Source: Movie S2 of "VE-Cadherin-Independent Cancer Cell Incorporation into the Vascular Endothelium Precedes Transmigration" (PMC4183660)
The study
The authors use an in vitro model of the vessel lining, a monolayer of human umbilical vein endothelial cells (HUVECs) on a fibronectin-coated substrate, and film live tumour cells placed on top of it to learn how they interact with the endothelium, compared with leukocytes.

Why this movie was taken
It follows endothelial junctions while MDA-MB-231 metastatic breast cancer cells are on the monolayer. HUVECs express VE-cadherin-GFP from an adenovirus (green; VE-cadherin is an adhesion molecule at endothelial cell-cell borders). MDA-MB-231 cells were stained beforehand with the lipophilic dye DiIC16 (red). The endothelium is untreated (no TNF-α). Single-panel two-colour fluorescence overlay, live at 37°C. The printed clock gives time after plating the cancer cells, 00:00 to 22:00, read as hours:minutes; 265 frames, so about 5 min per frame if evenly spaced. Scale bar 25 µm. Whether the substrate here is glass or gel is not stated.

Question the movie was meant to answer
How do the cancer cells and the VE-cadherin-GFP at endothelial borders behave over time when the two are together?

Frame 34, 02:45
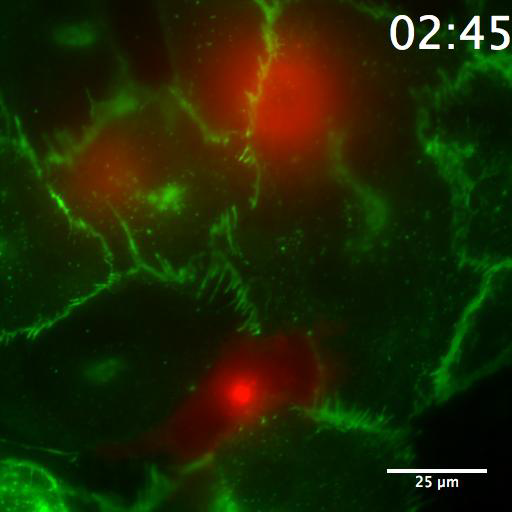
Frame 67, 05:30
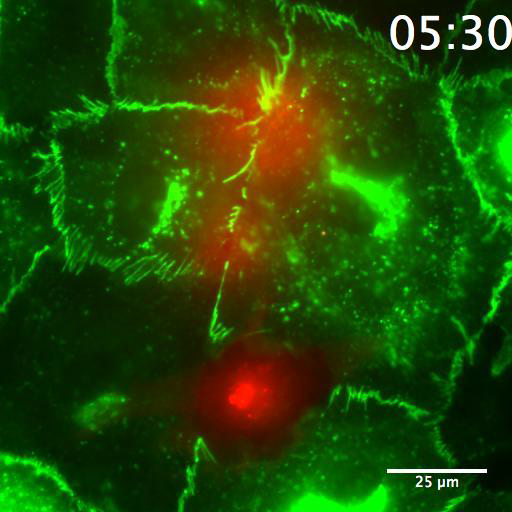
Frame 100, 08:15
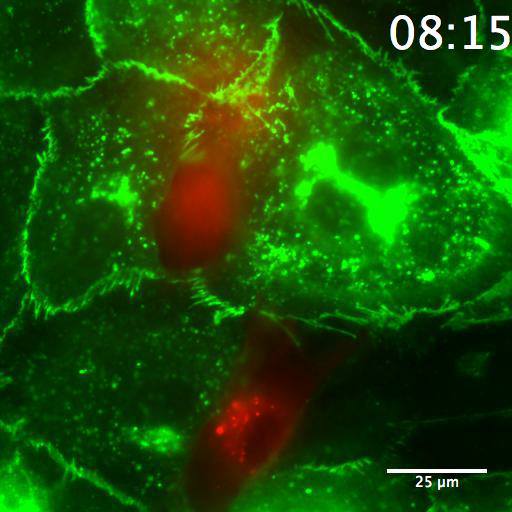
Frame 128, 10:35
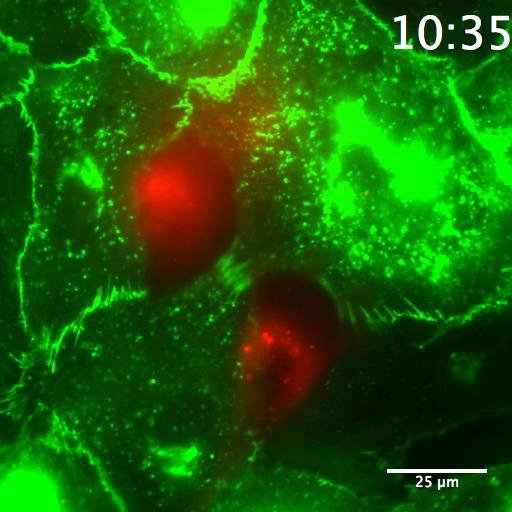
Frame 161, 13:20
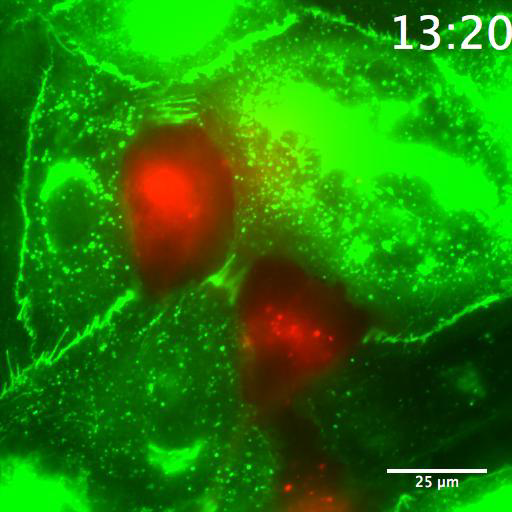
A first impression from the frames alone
Tumour cells become long-term members of the endothelial sheet instead of passing through it. Seen: VE-cadherin-GFP is interrupted at the first cell from about 01:25, at the second from about 06:05, and beside the third from about 13:05. All three sites are still occupied by flattened, focused tumour cells at 22:00. Known: leukocyte junction openings usually last minutes and reseal. Inference: the tumour cells replace endothelial contacts, probably by holding the substrate, so the junction has nothing to close behind. This intercalated state, without TNF-α, is the movie's main departure from the leukocyte pattern. Depth is not resolved, and one field contains only three such cells.

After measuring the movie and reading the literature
Tumour cells settle in the vessel lining
Two breast cancer cells filmed pushing open borders in a vessel-lining sheet stayed wedged in it to the end of a 22-hour movie, as the source paper already reports, but one of them crawled away from its entry point, and the junction came back in one, perhaps two, of the three places it left.

Some limits come first. This movie cannot show depth or adhesion to the substrate, nor whether the tumour cells would later cross, because there is no penetrable layer beneath. Only two insertions were filmed. The third tumour cell enters from the edge already spread, and another stays above the sheet for all 22 hours.

Within those limits, 2 of 2 filmed insertions behave as the first reader said. Cell A parts the VE-cadherin line at about 01:20-01:45 and cell B at about 06:05-06:25. Each fills a hole in the green endothelium of about 500-800 square micrometres for most of the movie, with green a quarter to a half of its surroundings. The cell that stayed above the sheet makes no such hole, which argues against a dye artefact. All three flattened cells are present at 22:00. In the last three hours, glare from saturated endothelial cells defeats the green measurement, so that persistence rests on red alone.

The cells persist, but A's site does not. A crawls about 50 micrometres, and it leaves three places. In one, a comb of VE-cadherin appears as its tail withdraws and lasts about two hours, until the third tumour cell takes the seam. In its original opening, a border also returns for about two and a half hours before A spreads back, but this may be an older border pulled in. In the last place no continuous junction forms by 22:00. The score used also responds to vesicles and failed its negative control, so these readings rest on the images. They speak against 'nothing to close behind', but they come from one cell.

The main conclusion is the source paper's own. Its Discussion says the cells 'clear a space in and appear to become part of the endothelium' without VE-cadherin junctions. Figure 7 is this movie, Figure 6B the same field, and Figure 4 gives the confocal test the reader asked for. Figure 1 shows the neutrophil contrast, Figure 2 the rounded endothelium, and Figure 3 the absence of a significant TNF-alpha effect and a similar spread area; Figure 5 shows no stiffness effect. The authors treat incorporation as a first step, so 'instead of passing through' goes further than either they or this movie can.

Intercalation without inflammatory stimulus is also known for PC3 cells, lasting integration for MDA-MB-231, and junction resealing after tumour-cell exit in zebrafish. What is left is a small lead: junction return behind a cell that moved sideways and never left the sheet.

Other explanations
(1) An endothelial layer continues over or under the tumour cell. Against: GFP falls to a quarter to a half of the surroundings and Figure 4 places a cell between endothelial cells. A thin GFP-poor lamella is not excluded. About 8%.

(2) A paused first stage of transmigration, not a settled state. For: the authors call incorporation the first of two steps. Untested here. Compatible with the best explanation; about 60% that it better describes the end state.

(3) Late occupancy reflects a failing monolayer (detachment, GFP overload). For: saturated, rounded-looking endothelial cells after 18 h; about 25% endothelial detachment reported, with rounded cells in Figure 2. Against: holes are already large and stable by 06:00-15:00. About 35% as contributor after 18 h, under 10% before.

(4) Dye bleed-through, focus or splicing. Against: the D control, no frame jump above 6 px. Under 3%.

(5) For junction return: an older neighbouring border was dragged into the vacated place, with no new contact formed. Likely enough at V0 (about 50%), less so at V1 (about 30%).

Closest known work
Nearest: PMC4183660 (opened), the source: same movie, same conclusion.

PMC13529746 (passages opened): MDA-MB-231 in zebrafish brain vessels; VE-cadherin falls and then reseals after full extravasation. Nearest to the junction return here; what is left is return behind a cell still in the sheet.

PMC4449123 (passages opened): PC3 cells intercalate between unstimulated HUVECs by endothelial retraction, filmed up to 5 h. Same kind, other cell line.

PMC7463713 (passages opened): MDA-MB-231 integrate into an endothelial monolayer, barrier resistance not reduced until 72 h; differs by invoking acquired VE-cadherin.

PMC8199973 (passages opened): incorporated breast cancer cells can show VE-cadherin-positive contacts, contrasted with the source.

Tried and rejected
- First filament score (top-hat area): its control box reached 58.6 um2 from vesicles. Replaced by an elongated-object score, which also failed as a specific test (negative box up to 27 um, positive junction 17-51 um). Images were used to decide.
- Disc/ring GFP ratio for E: did not show the hole; transverse profile used.
- Footprints after about frame 230: broken by glare.
- Summed phase-correlation shift (23, 37 px): mixes in cell movement, not used as drift.
- Single-cell occupancy in Movie S1: not attempted, spread cells hard to tell apart without dye.
- Faint VE-cadherin combs on E's right flank (frames 180-265): tumour contact or a dim endothelial neighbour, undecided; if tumour contact, they would go against 'no VE-cadherin at tumour borders'.

